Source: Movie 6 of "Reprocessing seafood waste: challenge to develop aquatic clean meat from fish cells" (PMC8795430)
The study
The authors established a fibroblast-like cell line (deSc) from fin tissue of the thread-sail filefish Stephanolepis cirrhifer. Without genetic manipulation, they change the culture medium, serum and culture surface and film how the cells respond, with cultured fish meat as the long-term aim.

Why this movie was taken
It belongs to the tests of three-dimensional culture. Unmodified deSc cells were placed in a flask made for three-dimensional culture, in L-15 medium with fetal bovine serum, at 25 °C without added CO2. It is a single-panel, greyscale transmitted-light time-lapse with no stain or fluorescent marker; cells appear with bright edges on a grey background. The methods give one picture every 60 s for differentiation movies, but it is not stated whether every picture was kept here, and many frames in the file are repeats. No clock or scale bar is printed; the paper gives the fin cells as about 20–50 µm in size. The text at lower right is a copyright mark.

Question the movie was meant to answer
How do the cells' shape, position and arrangement relative to one another change over time, if at all, under this culture condition?

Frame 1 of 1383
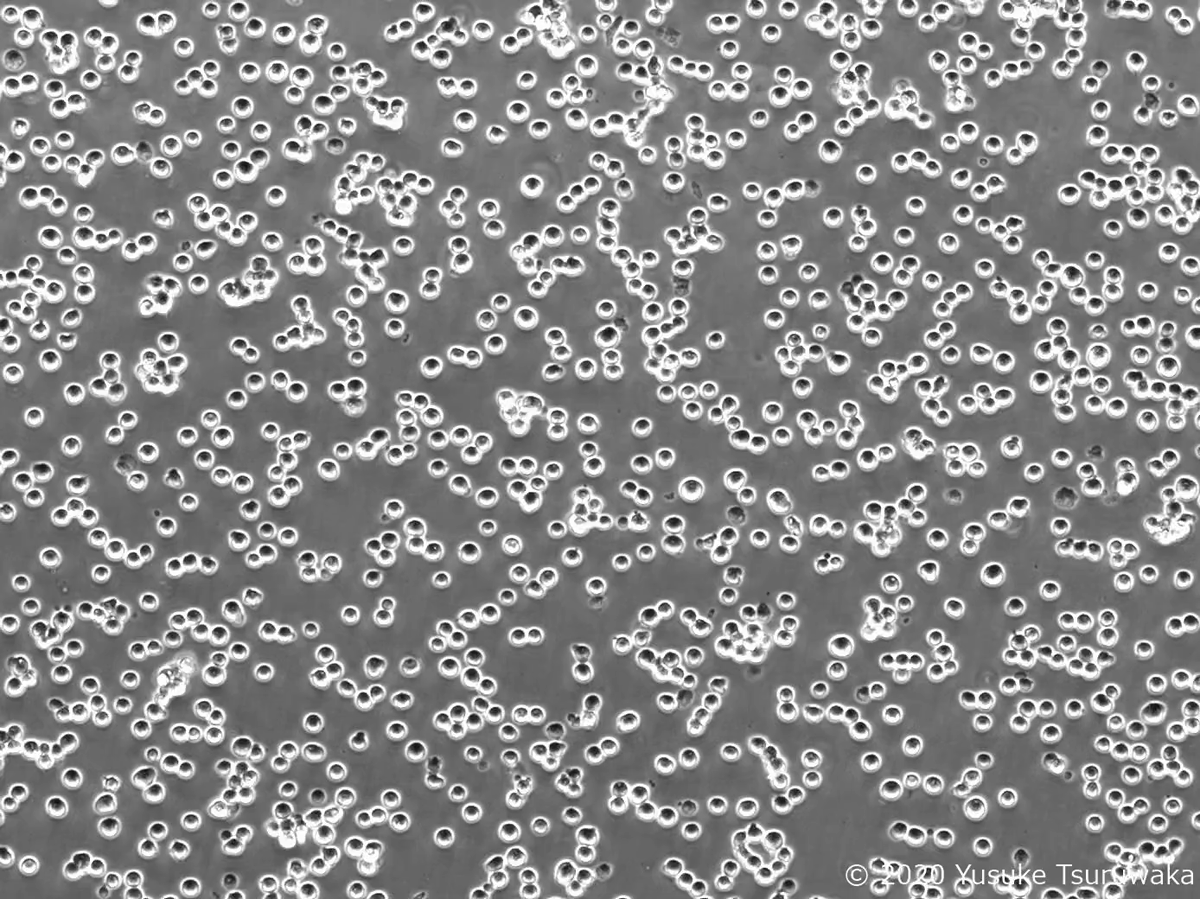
The deSc cells are fibroblast-like cells from filefish fin, and at this moment they are a freshly dispersed, unspread population: nearly every cell is a smooth sphere with a bright phase halo, thick and rounded rather than flattened on a surface. In other fibroblasts, rounding after detachment reflects cortical actomyosin tension with no integrin anchorage to oppose it. On an adhesive surface, integrins bind matrix proteins adsorbed from serum, actin-driven lamellipodia push outward, and the cell becomes flat and elongated. A flask made for three-dimensional culture generally offers little such anchorage, so cell–cell adhesion, typically through cadherins, can win and pull cells into aggregates. The experiment probes that balance between spreading, staying single and clustering.

The cells lie in roughly one layer, many single, others touching in pairs, short chains and small groups that keep their round outlines. That contact could be chance settling or early adhesion; one frame cannot separate them. A few brighter, irregular clumps, whose cell borders are hard to resolve, were probably carried over from incomplete dissociation. Scattered dark, low-halo bodies are probably dying cells or debris, while most cells have intact, refractile margins, consistent with viability but not proof of it. No clearly spread, spindle-shaped cell is visible.

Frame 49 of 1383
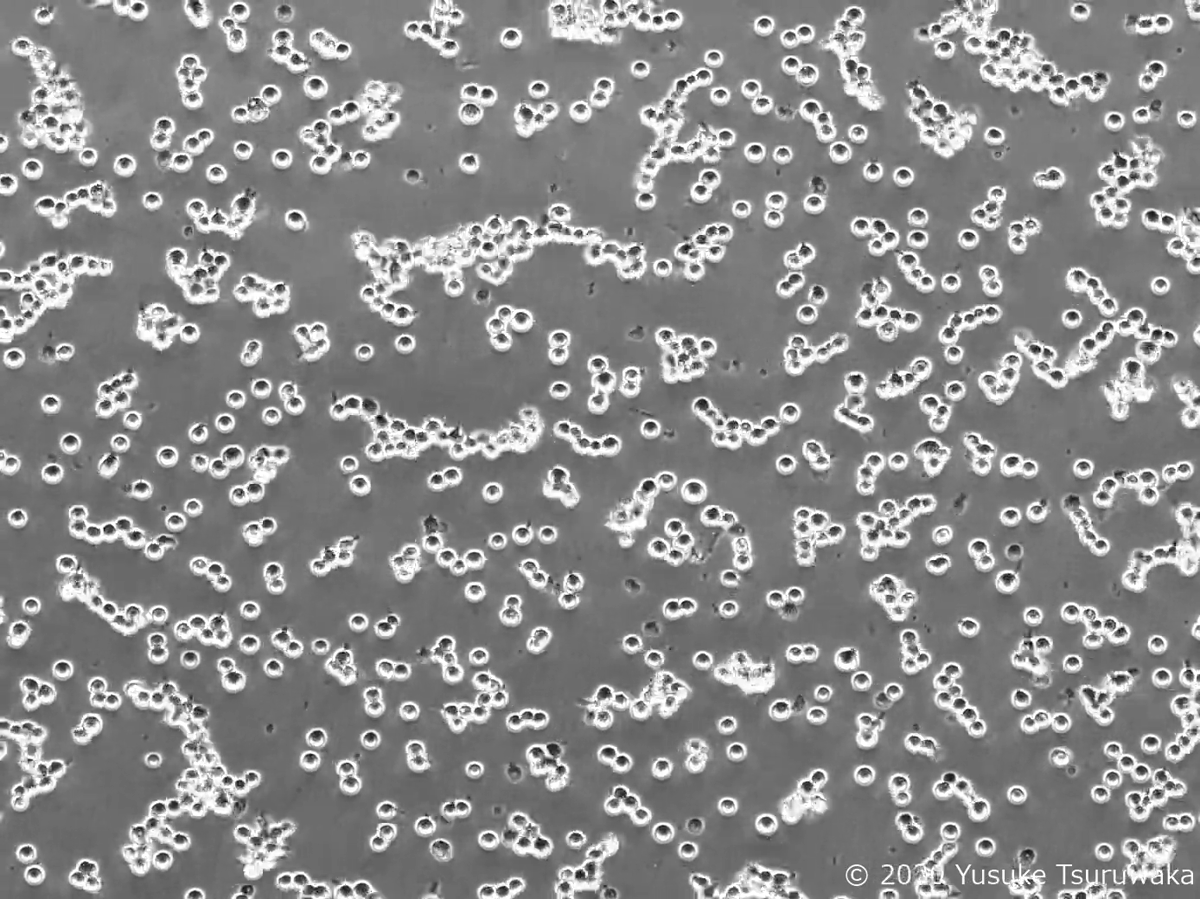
The deSc cells are aggregating: cells that meet stay together, and small groups join into larger ones, so single cells become fewer and cell-free lanes open between the clusters. Two neighbouring chains drew together and joined late in the interval into one long band, and a second band formed just below it in the same way. This persistence favours true adhesion over the chance settling I left open earlier. Cadherins are plausible, though sticky serum proteins or DNA from dead cells could also hold cells together.

The cells remain round, with no clear lamellipodia or spindle shapes, yet whole chains shift by several cell diameters. Weakly anchored groups are therefore probably carried by slow medium flow or settling, rather than crawling, although short-range pulling between touching cells may help. The aggregates are still branched and elongated, so cells stick faster than they rearrange into compact spheroids. Borders blur in the thickest parts, where cells probably pack tightly or pile up.

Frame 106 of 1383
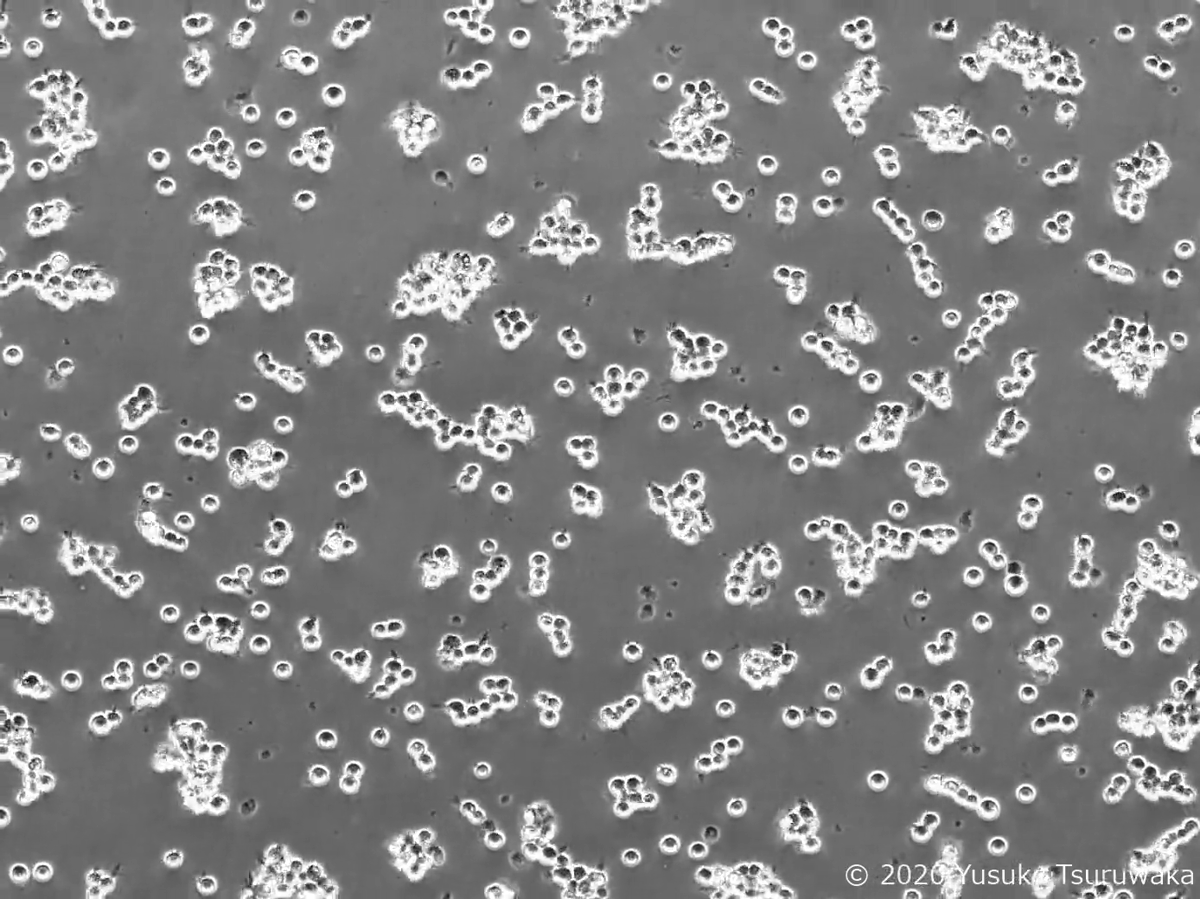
The deSc aggregates are now compacting: open chains shorten, fold and draw in toward denser clusters. The long upper band pulled apart early in the interval, and its left part rounded into a thick cluster. The lower-left chain collapsed in the same way, and the branched group near the right edge closed its central gap. Most of this reshaping came early, and the clusters then changed little.

Neighbouring groups contract toward their own centres while many single cells stay almost in place, so medium flow, which I favoured earlier, cannot be the main cause of this folding. Cell-generated tension is more likely: adhesion enlarges cell–cell contacts while cortical actomyosin pulls the group inward, as in other compacting aggregates. The broken band suggests that tension, perhaps helped by local drag, exceeded the strength of its weakest link.

Some cells also begin to probe their surroundings. A small group at lower left grows a thin process about one cell diameter long and then loses it, and a round single puts out two short spikes and withdraws them. Such rapid growth and retraction fits filopodia-like, actin-based activity better than passing debris. Cells remain rounded, without clear spreading.

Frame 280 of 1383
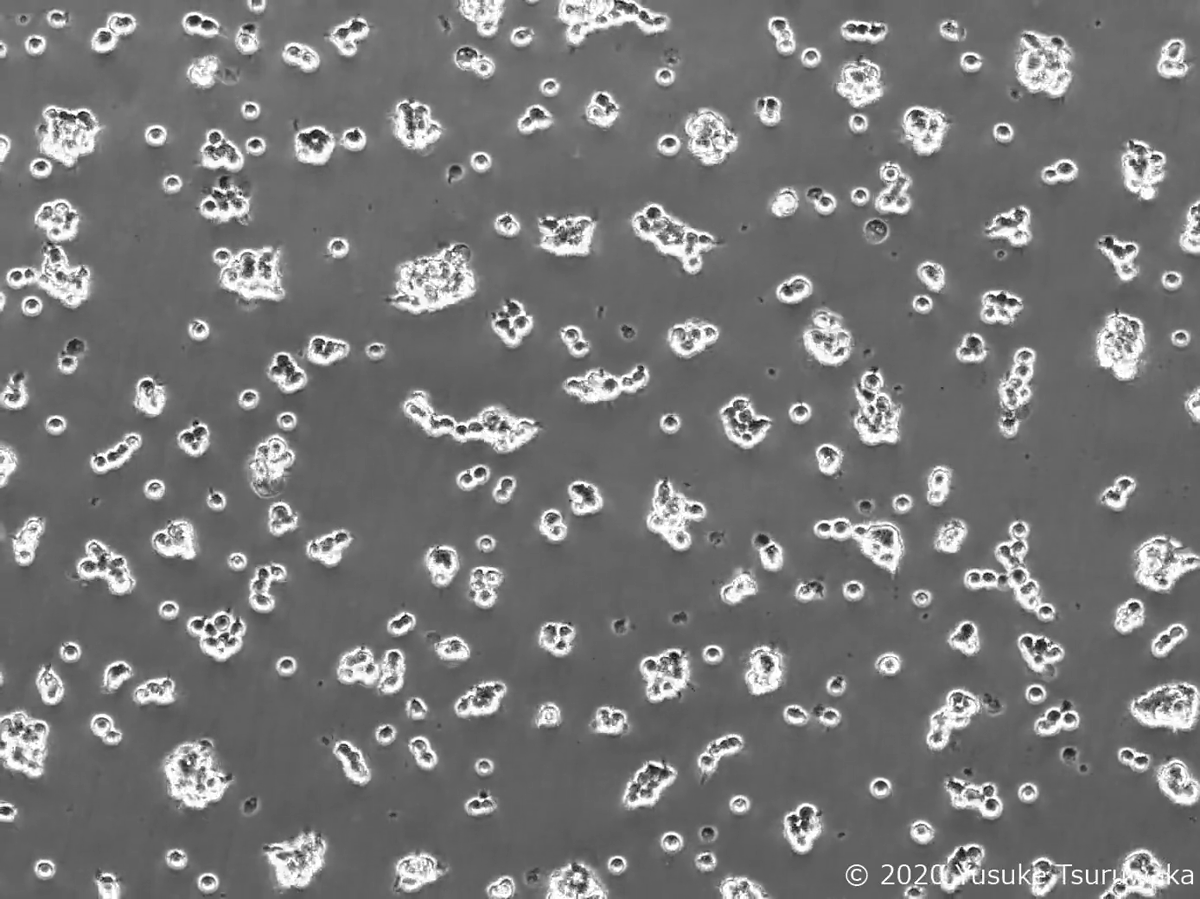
The deSc aggregates keep maturing by two routes at once: cells within a group pack tighter, and neighbouring groups fuse. A small cluster and the short chain beside it, right of centre, merged early into one rounded mass that then held its shape, and two adjacent clusters on the left became a single block. Several larger aggregates now have smoother outlines and blurred cell borders, as expected if contacts are widening under cortical tension, making the group behave like a slow viscous drop.

Chains are not a one-way stage. The long upper-right chain broke into pieces, while to its lower right two groups joined end to end, then shortened, and another branched chain formed late. Adhesion is therefore still capturing new partners while weak links fail.

Many singles stay round and unspread, probably limited by too few encounters. They are not inert: one at lower left, smooth early on, grows a short process, becomes slightly pear-shaped toward it, and varies it from picture to picture, so the cortex still probes although the cell does not flatten. One single near the broken chain lost its bright halo and turned pale and granular, probably a dying cell with a leaky membrane.

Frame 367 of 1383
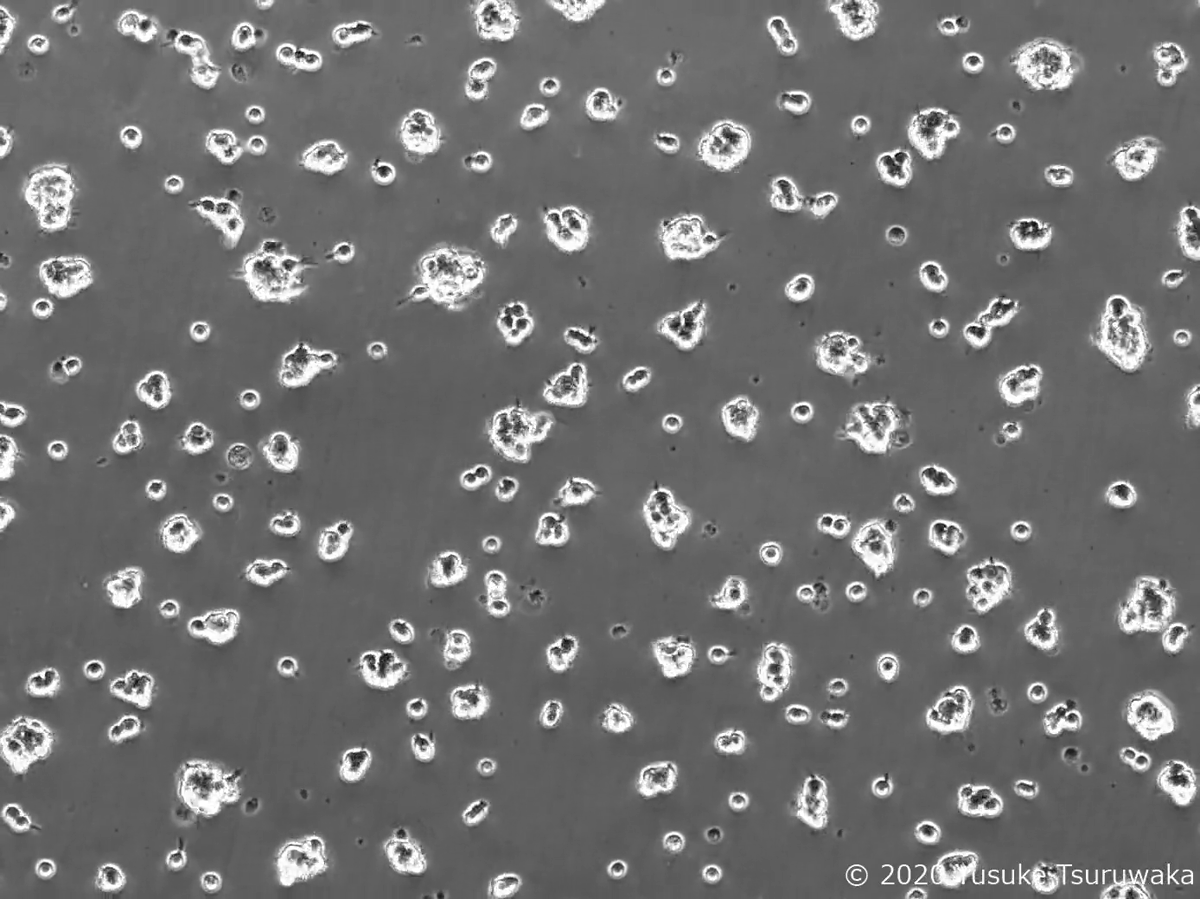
The deSc aggregates are rounding up while their edge cells and some singles keep probing with thin processes. The long central chain folds in from one end into a compact cluster, and the branched chain at lower right collapses into a near-round mass. At upper left, two neighbouring clusters touch, then merge along a widening contact. The aggregate near the upper right corner becomes almost spherical with blurred inner borders, as expected if adhesion and cortical tension minimise exposed surface.

The probing now lasts longer at one place. A single cell near the left-central cluster, smooth at first, grows a process that changes direction and finally points toward the cluster, whose facing edge also bears spikes. Such actin-based probing could capture neighbours or anchor cells weakly to the flask; guidance is unproven. Flat spreading is still absent.

Below this, a small aggregate sheds pale, granular cells, one of which persists beside it. Probably dying cells lose adhesion and are left out as the rest compacts.

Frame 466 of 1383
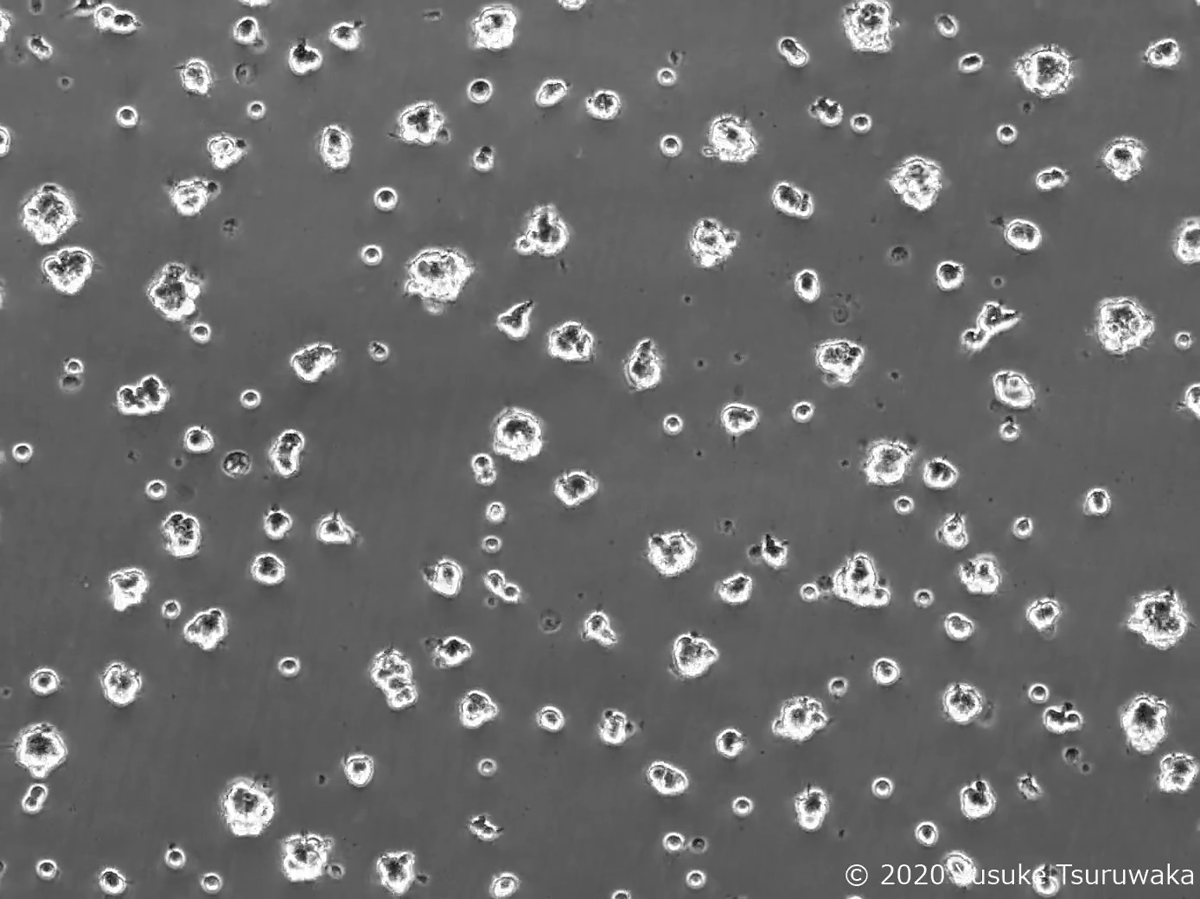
The deSc aggregates keep coarsening, and whole groups now travel to meet one another. In the centre, a small cluster and the compact one below it touched and fused, as did two more clusters lower down. At upper right, a third pair joined later. Each fusion went quickly from contact to an elongated body, then more slowly to a rounder mass, consistent with tension pulling against viscous resistance inside the tissue.

The left-hand aggregate that bore spikes shifted left by more than its own width, mostly late, while a lower-left one moved right and several round singles stayed put. Such opposed motion argues against uniform flow. The cells probably pull on the flask through weak, transient attachments, perhaps using their edge projections, though local currents remain possible. Traction would bring neighbours within reach without flat spreading.

The right-central aggregate lost its fringe of dark, granular material as it rounded, supporting exclusion of dying cells or debris. Isolated singles persist, so capture remains encounter-limited.

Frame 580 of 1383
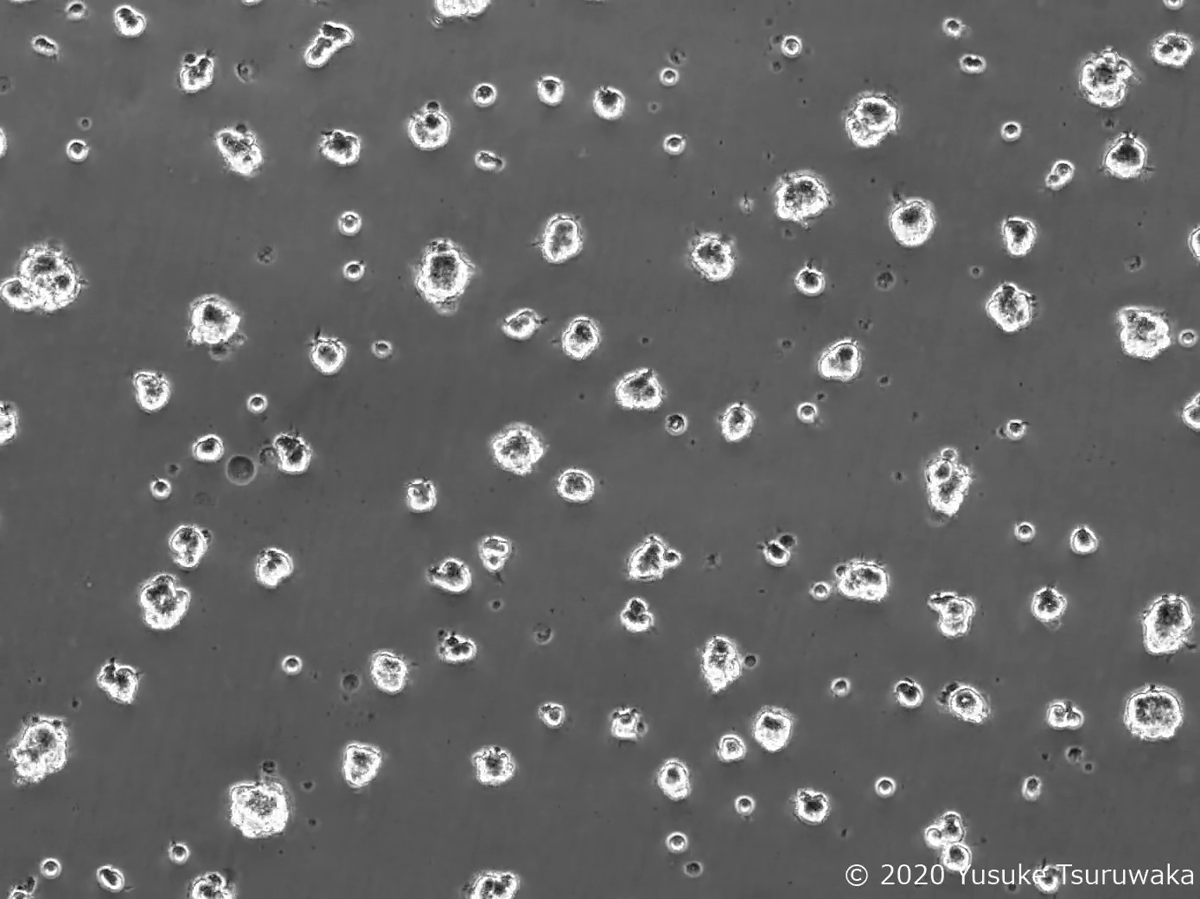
The deSc aggregates are now growing mainly by merging with each other, so there are fewer, larger bodies with wider gaps between them. On the left, two big neighbours touched early and slowly rounded into one mass, which ended the interval with a fresh lobe at its side. A lower-left pair did the same. Right of centre, one aggregate absorbed a neighbour early, rounded, then took in a second from below and is still elongated. Fusion therefore recurs before or after relaxation, and the tissue stays fluid enough to reshape.

Just above, an irregular group compacted and extended a fine process from its lower edge while staying nearly in place. The rounder cluster below then moved up to it, touched near where the process had been, and fused. The process may have helped contact, but pulling is not shown. Multicellular groups travel while many smooth singles barely move, which strengthens the case for traction by groups over bulk flow.

A dark, granular cell on the left swelled late into a pale, halo-free ghost, consistent with membrane failure and lysis.

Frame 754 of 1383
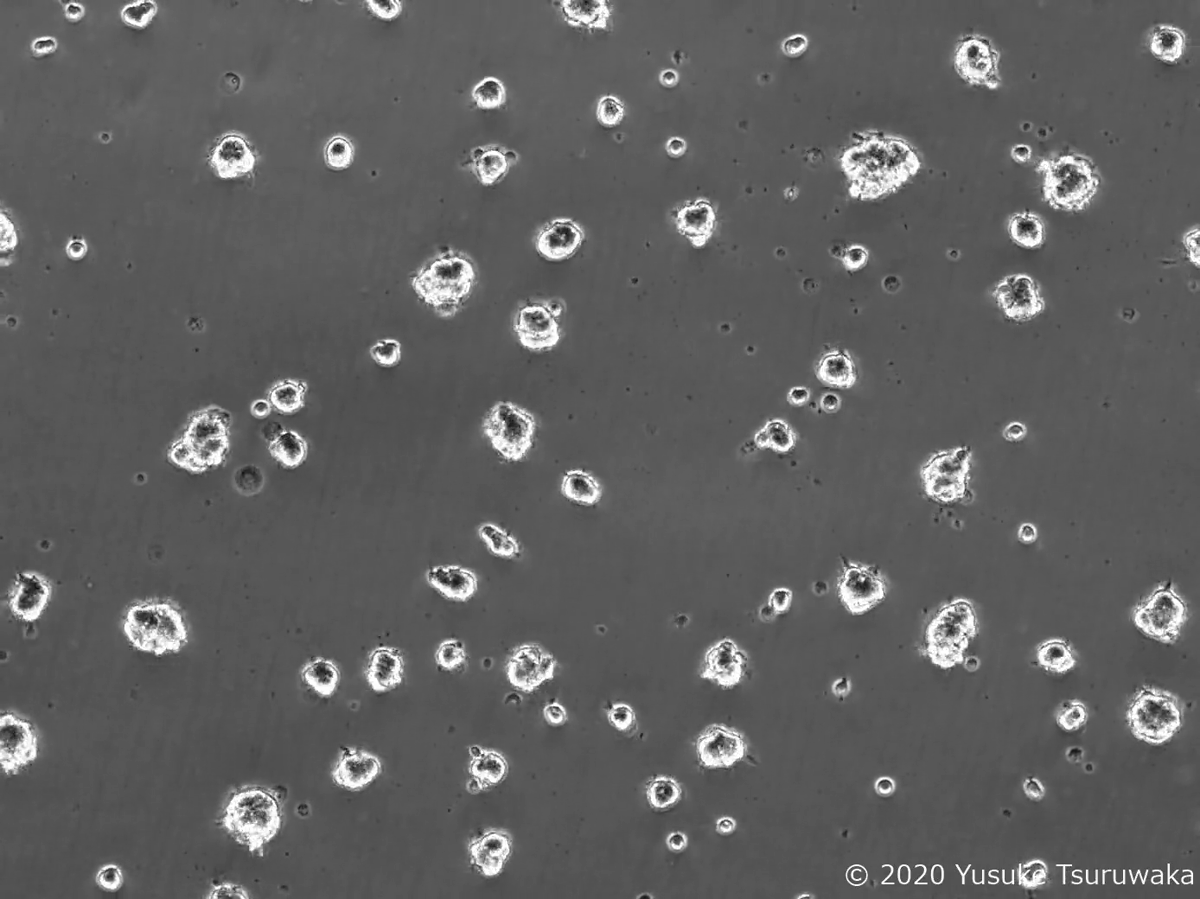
The deSc aggregates keep coarsening by serial fusion, with each merged body soon taking in another, so fewer but larger masses remain. At upper right, two aggregates fused and rounded, then a third joined, making one large, irregular body. At lower left, two merged early and rounded before a small cluster reached them, and that product rounded again. Contact still triggers quick joining and slower relaxation, so these tissues remain fluid.

On the left, a small cluster moved onto a nearly motionless single cell; a large aggregate, itself newly fused, then took up that pair. This supports the encounter limit: singles can adhere but depend on mobile groups reaching them. The lysed ghost nearby stayed almost in place while living groups travelled several cell diameters. Unless it is stuck to the flask, that inert body argues further against bulk flow and for active traction, though attachments are not resolved. Edge spikes persist without flat spreading, so cell–cell cohesion still prevails over spreading on the flask.

